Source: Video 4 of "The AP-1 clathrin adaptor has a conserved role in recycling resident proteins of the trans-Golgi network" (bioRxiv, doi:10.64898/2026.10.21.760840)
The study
The authors knock out the µ1A subunit of AP-1 in human RPE-1 cells (retinal pigment epithelium), and ask where AP-1 acts and what it does in membrane traffic at the Golgi.

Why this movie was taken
It follows a transmembrane secretory cargo, the transferrin receptor (TfR) tagged with SBP-mScarlet. The cargo is held in the ER, released with biotin and given about 10-15 min to reach the Golgi. Cargo fluorescence outside the Golgi is then photobleached, and the unbleached Golgi pool is followed (iFRAP). The Golgi is marked with GalNAc-T2-HaloTag labelled with a far-red dye. Magenta is probably TfR and green the Golgi marker (inferred, not stated for this movie). Two live cells are shown one after the other, not side by side: by analogy with the companion movies, first wild type, then µ1A knockout. Frames are averaged projections of confocal z-stacks, one per minute; the printed clock (min:s) starts at 00:00 after bleaching and ends at 40:00. Scale bar probably 5 µm, as in the companion movies.

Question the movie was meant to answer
What happens over time to the TfR signal in the Golgi region, and does it differ between wild-type and µ1A knockout cells?

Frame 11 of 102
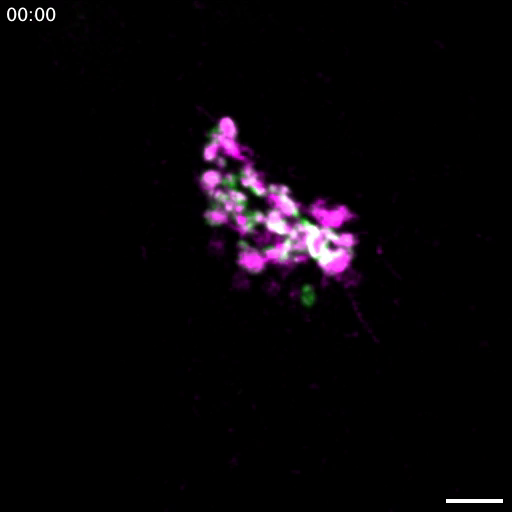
The transferrin receptor (TfR), a membrane protein that carries iron-loaded transferrin into cells, is caught here partway through its first trip to the surface. Newly made TfR normally passes from the ER through the Golgi stacks to the trans-Golgi network, where tubules and vesicles bud off and carry it to the plasma membrane, directly or through endosomes. AP-1 links cargo tails to clathrin at trans-Golgi and endosomal membranes. Whether it drives export, or instead returns proteins to the Golgi, is what losing µ1A can test. With TfR outside the Golgi bleached, the decline of the remaining pool should report mainly net export.

At time zero this cell, named as wild type on the opening card, holds nearly all its visible TfR in a Golgi ribbon of linked, lumpy elements, while the surrounding cytoplasm is almost dark, as expected just after bleaching. TfR overlaps much of the GalNAc-T2, a resident stack enzyme, but also fills rounded domains at the ribbon's edges where the enzyme is weak. These are probably trans-side membranes already sorting cargo from residents. A few dim, rounded, enzyme-free TfR compartments beside the ribbon are probably endosomes or lysosomes spared by the bleach. One detached GalNAc-T2 element carries little TfR. A faint, thin TfR strand several micrometres long runs outward from the ribbon's edge and may be an export tubule, so departure may have begun.

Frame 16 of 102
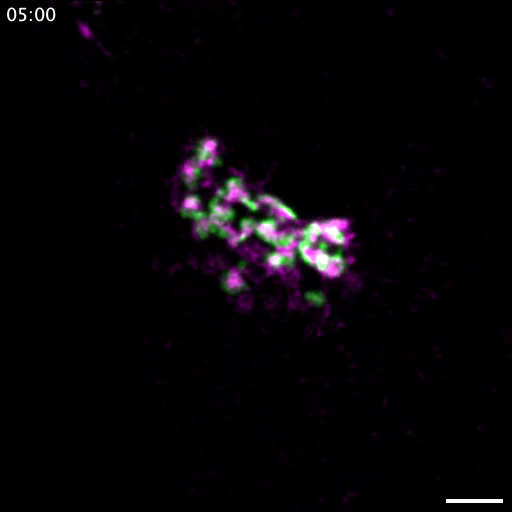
TfR is leaving the Golgi. Over five minutes its signal in the Golgi falls by about 30% while GalNAc-T2 stays constant, so export starts at once and the cargo is being drained from an organelle that keeps its resident enzyme. This is a minimum, because the brightest lobes begin above the display range. The TfR-rich lobes at the ribbon's edges shrink most visibly. Imaging bleach may contribute, but such uneven loss fits sorting and budding from cargo-loaded domains. Thin TfR strands appear near the ribbon around two minutes, and fine TfR spots become more numerous around it by five. These are probably export carriers and small endosomes receiving cargo, where the signal is diluted. The dim, rounded, enzyme-free compartments present from the start persist beside the ribbon.

The remaining lobes stay with the ribbon, and some now show GalNAc-T2 around a TfR core. This favours Golgi membrane over spared endosomes and suggests intense TfR partly masked the enzyme earlier. A bright TfR spot enters from the periphery at two minutes and first approaches the Golgi, so it may come from unbleached cytoplasm or a neighbouring cell rather than being a Golgi-derived carrier.

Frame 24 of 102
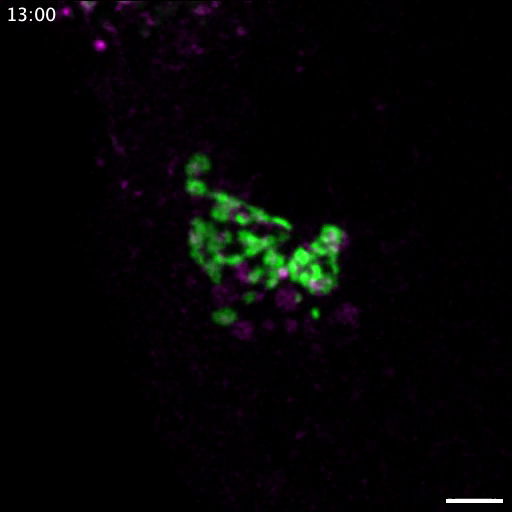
TfR has now largely emptied from the Golgi in this wild-type cell. The steady loss continues: about 60% of the starting signal remains at six minutes, a third at ten and a fifth at thirteen, so half had left by about seven minutes. GalNAc-T2 stays throughout, tracing a fenestrated network, so the organelle remains intact while its cargo leaves.

The last strong TfR lobe, at one end of the ribbon, extends a long, thin tubule. It is clear from eight to ten minutes, fainter at eleven and twelve, and about 5-10 µm long; the lobe then dims. The tubule carries TfR without detectable GalNAc-T2, direct support for sorting into export carriers at a trans-Golgi exit site. It was probably pulled out along microtubules by motors, though detachment is not resolved.

The rounded, enzyme-free TfR compartments beside the ribbon stay dim but do not drain, as expected of larger endosomes or lysosomes rather than export carriers. The bright peripheral spots lie toward a second GalNAc-T2-positive structure at the edge of the view. Whether that is a neighbouring cell or another part of this one is unresolved.

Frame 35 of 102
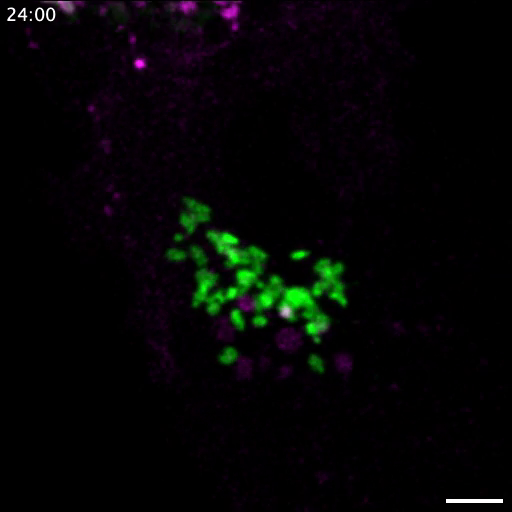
The Golgi has reached the tail of TfR export. The weak TfR still mixed with the GalNAc-T2 network at 13 minutes halves by about 17-20, to roughly a tenth of its starting level, so the slower-leaving remainder drains too. One compact TfR spot at the Golgi's edge stays bright throughout, sometimes overlapping the enzyme. It may be a retained trans-Golgi domain or a docked endosome. The rounded, enzyme-free compartments dim only slightly, which fits stable endosomes or lysosomes and argues against bleaching from imaging as the main cause of the Golgi's TfR loss.

Faint TfR becomes more visible across the cytoplasm by 20-24 minutes, sparing an oval that is probably the nucleus. This could be exported TfR diluted into small endosomes and the surface, though late ER cargo or fluorophore recovery could contribute.

The ribbon itself loosens: between about 14 and 21 minutes, GalNAc-T2 gathers into more compact elements with shifting contacts, and the largest connected piece shrinks at times to about a third of the network. By 22-24 minutes many elements again touch, as far as this resolution can tell. Changing links between stacks, perhaps from light stress or normal remodelling, could explain this; most cargo had left beforehand.

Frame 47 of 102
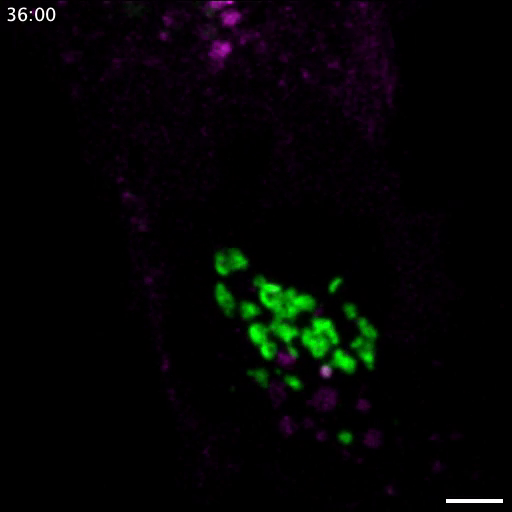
The Golgi now holds almost no mobile TfR. The last pale TfR patches within the GalNAc-T2 elements fade by about 28-30 minutes, to about 5% of their starting level, and no new cargo visibly refills them. In this wild-type cell export is therefore close to complete and net return is undetectable.

The compact TfR spot is the exception, remaining bright for all 12 minutes. At 36 minutes it sits just clear of the nearest Golgi element yet still seems to carry some enzyme signal. That favours a separate body containing both proteins, perhaps a Golgi fragment or a degradative compartment, over a docked recycling endosome. The dim, rounded compartments also persist.

From about 30 minutes, faint TfR lines one cell margin, and by 36 a diffuse band ends sharply at the opposite margin. This is probably plasma membrane or nearby endosomes receiving exported cargo.

The Golgi stays clustered, as elements with some hollow, ring-like forms. It shifts together with the rounded compartments and cell margin, suggesting whole-cell movement or stage drift.

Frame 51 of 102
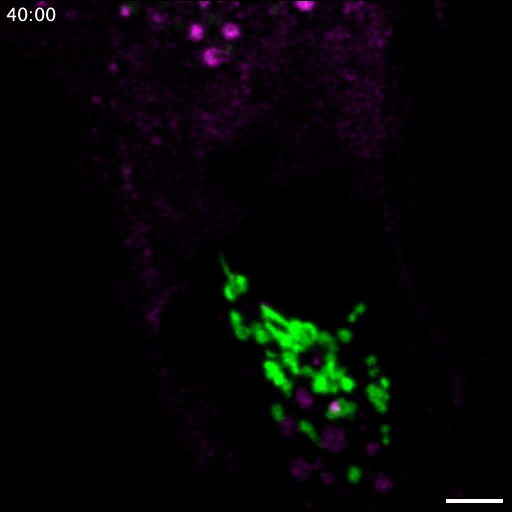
The Golgi ends its 40 minutes almost empty of TfR but still dynamic. Its main GalNAc-T2 elements lengthen and partly rejoin into a branched network, so the earlier loosening looks more like reversible ribbon remodelling than lasting damage. Some small elements stay separate. From about 38 minutes one outlying element extends a thin GalNAc-T2-positive tubule that lengthens by 40. Unlike the earlier TfR tubule, it carries the resident enzyme and no obvious cargo, so it is probably membrane pulled along microtubules, perhaps a future link between stacks.

The compact TfR spot touches a Golgi element again by 37 minutes and remains on it when that element separates at 40. This weakens my separate-body reading and favours a retained Golgi domain or a firmly attached compartment.

Diffuse and punctate TfR beyond the nucleus and along the cell margins is somewhat clearer, consistent with an endosomal and surface pool. TfR over the Golgi holds at about 4% of its starting level, with no visible return, so net export dominates in this wild-type cell.

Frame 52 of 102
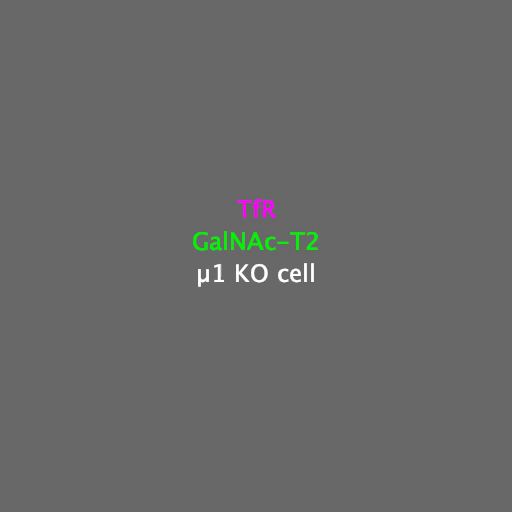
No cell is visible in this frame, so the system shows nothing new. A title card now introduces the µ1 knockout cell and confirms which signals are TfR and GalNAc-T2.

The wild-type cell just followed sets the reference: about half of its Golgi TfR left within seven minutes and four-fifths within 13, the slower remainder faded by 28-30 minutes, and GalNAc-T2 stayed behind. The µ1A knockout cell should lack functional AP-1, because µ1A is the subunit that reads tyrosine-based sorting signals, a type found in TfR's cytoplasmic tail. If AP-1 is needed for export, TfR should linger among the GalNAc-T2 membranes. If AP-1 mainly returns proteins to the Golgi, TfR could drain at a similar or even faster rate. A slower rate would still not prove a direct role, because AP-1 may retrieve other proteins that forward transport needs [PMC10996651]. One cell per genotype can illustrate a difference but cannot establish its size.

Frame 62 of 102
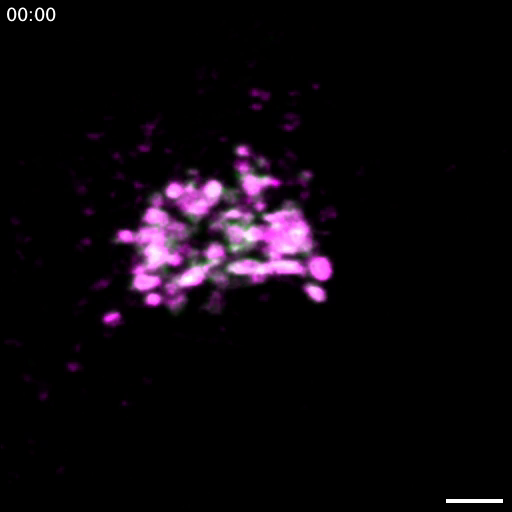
The µ1A knockout cell has loaded its Golgi with TfR, so cargo can leave the ER and reach this organelle without functional AP-1. At time zero TfR fills most of the GalNAc-T2 membranes and is concentrated in bright lobes and rounded elements around their edges, much like the wild-type starting point. Most of these lobes also carry some enzyme, though intense TfR probably masks part of it.

The Golgi looks more broken into lumps than the wild-type ribbon did, but the wild-type ribbon also remodelled, so one cell cannot tie this to AP-1 loss. Faint TfR spots scatter through the surrounding cytoplasm, and one Golgi element has a short pointed extension rich in TfR and poor in enzyme. These may be carriers and a budding tubule, suggesting export has begun, but spots spared by the bleach would look the same. The test is now whether the Golgi pool drains over the next 10-15 minutes, as in wild type.

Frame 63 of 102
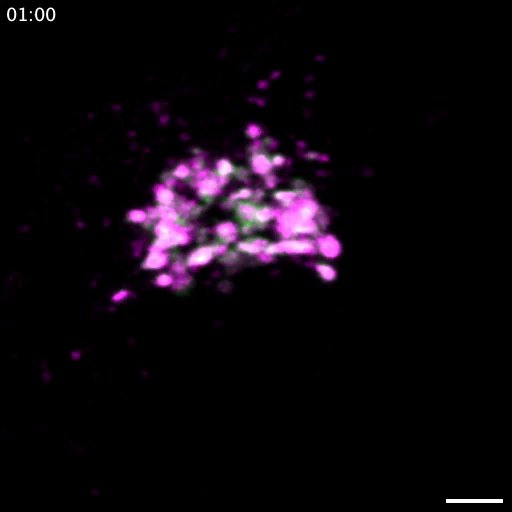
The µ1A knockout Golgi still holds nearly all its TfR after one minute. This is too early to call retention, because the wild-type pool also fell gradually. Two rounded TfR lobes on its outer edge look slightly smaller, one with relatively more GalNAc-T2, but the large lobes and elongated elements stay bright. The whole Golgi shifts together, suggesting cell movement or stage drift.

The pointed, TfR-rich extension is gone, and a small rounded element now sits beside its parent lobe. The membrane may have retracted or pinched off, but one-minute sampling cannot distinguish these. Just beyond it, a small element that was already faintly GalNAc-T2-positive now looks elongated, with a TfR-rich end. It could be receiving a carrier or extending a tubule itself.

Small TfR spots around the Golgi rearrange relative to it, so at least some are probably mobile carriers or endosomes. That fits traffic continuing without AP-1, but none can be traced to a Golgi exit site.

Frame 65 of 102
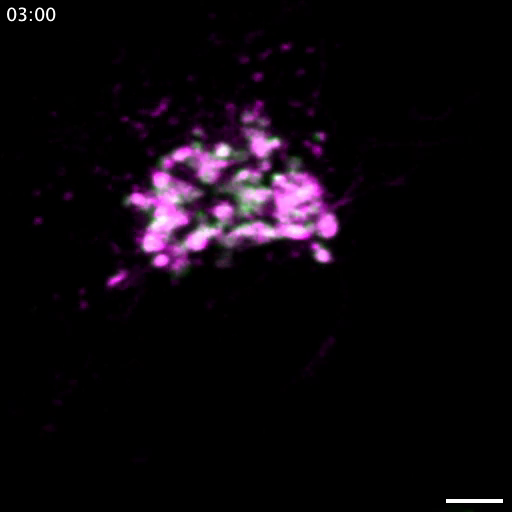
The µ1A knockout Golgi is probably exporting TfR through long tubular carriers, so making them does not seem to need AP-1. At two minutes a very faint TfR strand curves many micrometres outward from the side of the Golgi with the largest TfR lobe. By three minutes a clearer strand projects from that same edge, with fainter ones beyond it and another near the presumed nucleus. None carries detectable GalNAc-T2, as with the wild-type tubule, so cargo is still being sorted from the resident enzyme. Motors probably draw them along microtubules, although carriers moving during a z-stack could also leave streaks.

The large lobe opens into a mesh with dark gaps, and a TfR-rich knob at the Golgi's tip dims to reveal more enzyme. Both fit early cargo loss, but only about 4% of the Golgi signal has gone at three minutes, against about 15% in wild type. Signal above the display range may hide some early loss in both. The elongated, TfR-rich body beyond the opposite edge shifts with the Golgi, suggesting a stable compartment rather than a departing carrier.

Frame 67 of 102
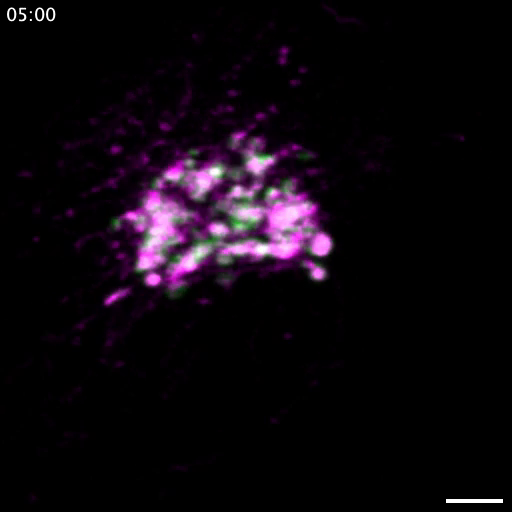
The µ1A knockout Golgi is now visibly losing TfR into the cytoplasm, so export is under way without AP-1. Between three and five minutes the TfR-rich lobes along the Golgi's outer side soften and dim, exposing more of the GalNAc-T2 they masked. Over the same interval TfR spots and short streaks multiply around the organelle, most clearly by five minutes. Many streaks lie roughly along lines leading away from the Golgi, as expected of carriers moving on microtubules. Cell or stage movement could blur some, but they do not all follow the Golgi's shift.

The long strand at the Golgi's side is gone by four minutes, so it was transient, though whether it detached or retracted is unresolved. Export is uneven: the rounded lobes at the Golgi's lower corners, near the presumed nucleus, and the elongated body beyond stay bright, perhaps as slow-emptying domains or attached endosomes. The loss is already slower than in wild type: only about a tenth of the Golgi TfR has gone at five minutes, against about 30% there. Intense, off-scale lobes could hide some loss, but both cells began with similar amounts of it.

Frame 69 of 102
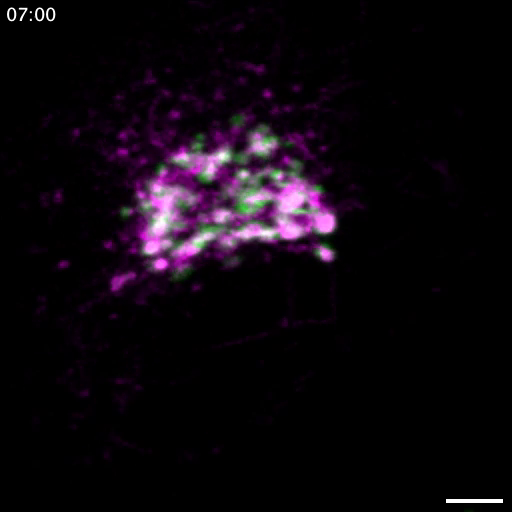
TfR export from the µ1A knockout Golgi continues between five and seven minutes. TfR dims along the outer side and through the interior, so more GalNAc-T2 shows through and some small outer elements are now mainly enzyme. TfR spots remain plentiful around the Golgi, and faint ones lie farther out beside the presumed nucleus, consistent with cargo spreading into carriers and endosomes.

Long-range carriers probably still form without AP-1. At six minutes a very faint, enzyme-free strand runs many micrometres outward, roughly level with the large rounded lobe. It is gone a minute later, when thin, sharply bent strands cross the nuclear region below that lobe. These could be tubules on microtubules or the tracks of carriers moving during the z-stack.

The rounded lobes near the nucleus empty slowly. The elongated body beyond the Golgi dims and turns from a rod into an irregular shape, so it is less stable than I suggested. The lag behind wild type is widening: about 80% of the starting TfR remains in the knockout Golgi at seven minutes, when wild type had lost nearly half. One cell of each kind cannot show whether AP-1 loss is the cause.

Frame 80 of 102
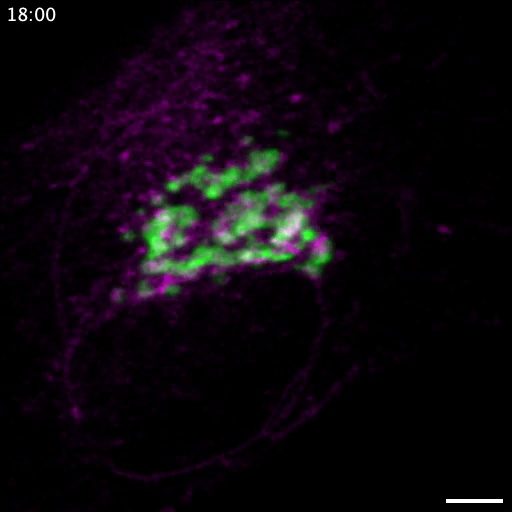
The µ1A knockout Golgi has now exported at least half of its TfR, so bulk export can proceed without AP-1, but slowly. TfR falls steadily from seven minutes, first on the outer side, while GalNAc-T2 stays in the membranes. About 60% of the starting signal remains at 13 minutes and 45% at 18, against 20% and 11% in wild type, and overlying cytoplasmic TfR explains only part of this. A TfR-rich domain at the nuclear corner empties last and is still visible at 18 minutes. In HeLa cells, µ1A loss also delayed TfR exit from the trans-Golgi network [PMC11567898].

From eight minutes a TfR tubule without detectable enzyme leaves that corner. It is about 8 µm long at nine minutes, 27 µm at ten and over 40 µm at twelve, when it reaches the edge of the view. It branches, curves around most of the nucleus by 14-16, and is still nearly complete at 18. Its advancing tip and branches argue against nuclear-envelope staining, and growth of some 20 µm in a minute fits pulling by microtubule motors. Its long connection to the Golgi may reflect delayed scission. It also makes tubules likelier for the seven-minute strands.

TfR meanwhile builds into a fine haze of spots and streaks in the outer cytoplasm, probably endosomes and cell surface.

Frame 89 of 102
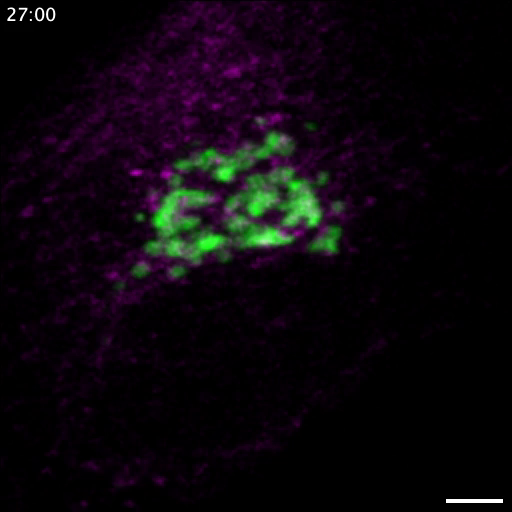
The µ1A knockout Golgi keeps losing TfR, but the loss slows. The TfR-rich domain at the nuclear corner dims most between 18 and 23 minutes. Over the whole interval TfR in the GalNAc-T2 membranes falls from about 45% to 31% of its starting level, against only about 5-6% in wild type by 27 minutes. Part of this is cytoplasmic haze above and below the Golgi; taking it off still leaves about 15%. The remainder is hard to see because strong enzyme signal covers it.

The long TfR tubule around the nucleus breaks up between 18 and 19 minutes, leaving segments near its Golgi end and a streak along the far cell margin. By 21-23 only that marginal line remains, and it merges with surface-associated TfR. The sudden loss fits breakage into smaller carriers or retraction, and further disfavours nuclear-envelope staining.

Outer cytoplasmic TfR becomes a finer, more punctate haze, probably endosomes and surface, with no visible rise in the Golgi. Small enzyme-free TfR spots beside and between Golgi elements could be endosomes or residual trans-Golgi membrane. GalNAc-T2 keeps its overall layout, though one corner element separates.

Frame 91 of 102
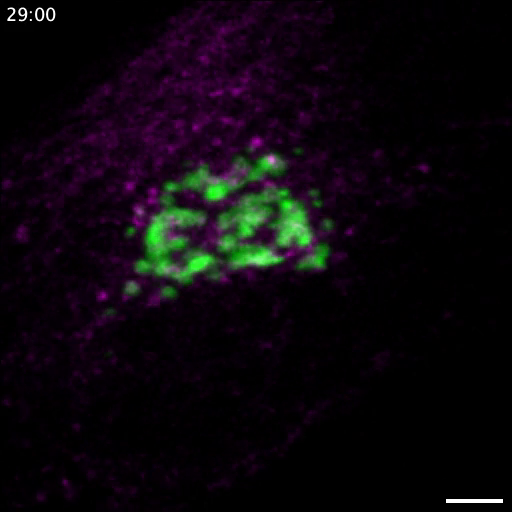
The µ1A knockout Golgi changes little over these two minutes, which places it on a slow tail of export. TfR within the GalNAc-T2 membranes holds at about 30% of its starting level, roughly half of it cytoplasmic haze overlying the Golgi. At this age the wild-type Golgi was down to about 5%. The knockout therefore keeps a real remainder, though not a complete block in export, since most cargo has gone.

Several enzyme-free TfR spots beside one end of the Golgi keep roughly their places as the whole organelle shifts by nearly 2 µm, as does a TfR-rich gap between two Golgi elements. These look like compartments held near the Golgi, probably pericentriolar endosomes or leftover trans-Golgi membrane, rather than carriers in transit. A brighter TfR spot appears on the tip of the outermost element at 29 minutes, with another just beyond it. It could be an endosome passing over, a local exit domain or returning cargo, and one frame cannot decide.

GalNAc-T2 elements keep their arrangement, and the outer TfR haze persists.

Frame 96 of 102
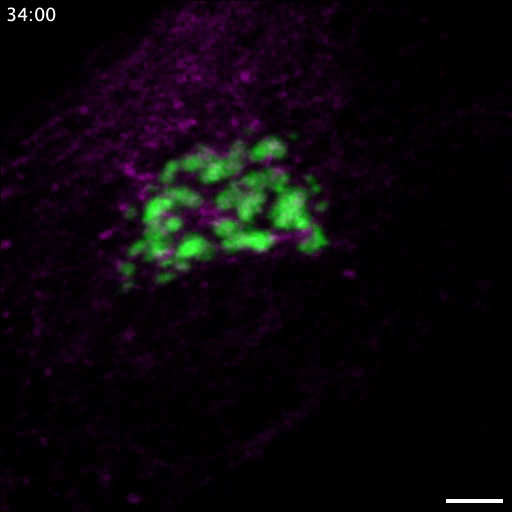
The µ1A knockout Golgi stops losing TfR at any appreciable rate over these five minutes, with its remainder nearly steady. TfR over the GalNAc-T2 membranes stays near 28% of its starting level, about twice the brightness of the surrounding haze, whereas wild type had fallen to about 4-5% by this age. A steady level could mean a slow-leaving pool, export balanced by return from endosomes, or recycling endosomes packed against the Golgi; this signal cannot tell them apart. The bright TfR spot on the outermost element's tip dims after 30 minutes and is gone by 31, which fits a passing endosome or brief exit domain rather than lasting return of cargo.

TfR persists in the enzyme-free cluster beside one end of the Golgi and in the gap between its central elements. Individual spots rearrange, but both sites remain occupied, favouring pericentriolar recycling endosomes, though leftover trans-Golgi membrane is not excluded. The outer haze persists, and faint TfR lines the far cell margin, probably surface or nearby endosomes.

GalNAc-T2 elements look somewhat more separated by 34 minutes, with their overall layout kept, consistent with modest ribbon remodelling like that in wild type.

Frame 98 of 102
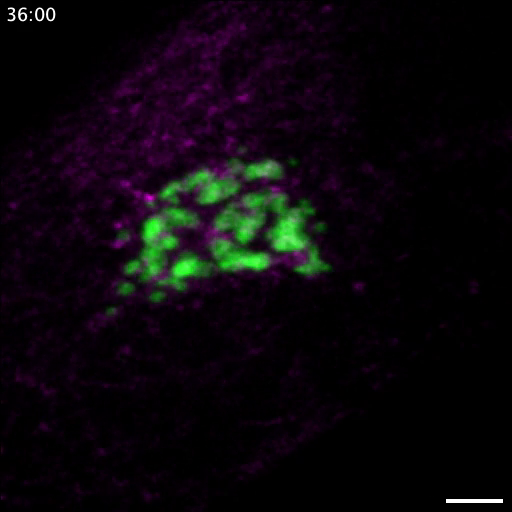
The µ1A knockout Golgi changes little over these two minutes and still holds a remainder of TfR. Signal over the GalNAc-T2 membranes stays near 27% of its starting level and remains about twice the surrounding haze, so the organelle is neither emptying further nor refilling. Wild type at this age kept its resident enzyme but only about 4% of the TfR signal.

TfR is now spread more evenly over the enzyme-positive elements and the spaces between them than at the start, which suggests a mixture of residual Golgi cargo and closely packed endosomes. The central gap and the gap by the nuclear corner stay occupied while the whole Golgi shifts by nearly 2 µm, and the cluster at one end rearranges, with one spot brightening against the Golgi's edge by 36 minutes. This still favours tethered pericentriolar endosomes, with some residual trans-Golgi membrane possible.

A small GalNAc-T2 element moves about 1.4 µm outward from the Golgi's corner, mostly by 35 minutes. It may be a ribbon fragment pulled along microtubules; a faint TfR streak lies just beyond it, but no connection is resolved.

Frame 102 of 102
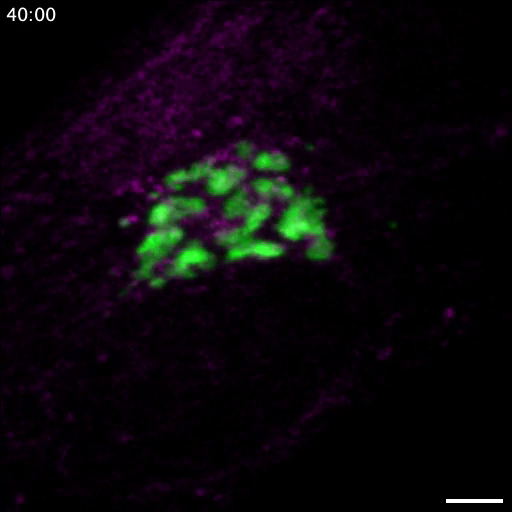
The µ1A knockout Golgi ends its 40 minutes with a lasting TfR remainder. About a quarter of the starting signal still lies over the GalNAc-T2 membranes, or roughly 13-15% after allowing for cytoplasmic haze, and it has barely fallen since about 30 minutes. Wild type ended at about 4%. A pale TfR patch on an outer element at 38 minutes fades by 40, so it is not lasting return. TfR persists in the central gap and the cluster at one end, but weakens in the nuclear-corner gap by 40, so that site was less stable than the others.

GalNAc-T2 elements keep remodelling. Several small ones at one corner become less distinct as neighbouring elements elongate, and a thin enzyme-positive strand projects there at 40. Fusion or overlap in projection could explain this. TfR outside the Golgi remains a fine haze along the cell margins, with mobile spots that are probably endosomes.

In these two cells, TfR leaves the Golgi with or without AP-1, but it leaves more slowly and less completely without it. AP-1 is therefore not essential for bulk TfR export but probably speeds it. It could act directly on carriers, or indirectly by returning components that export needs; net loss cannot separate these.

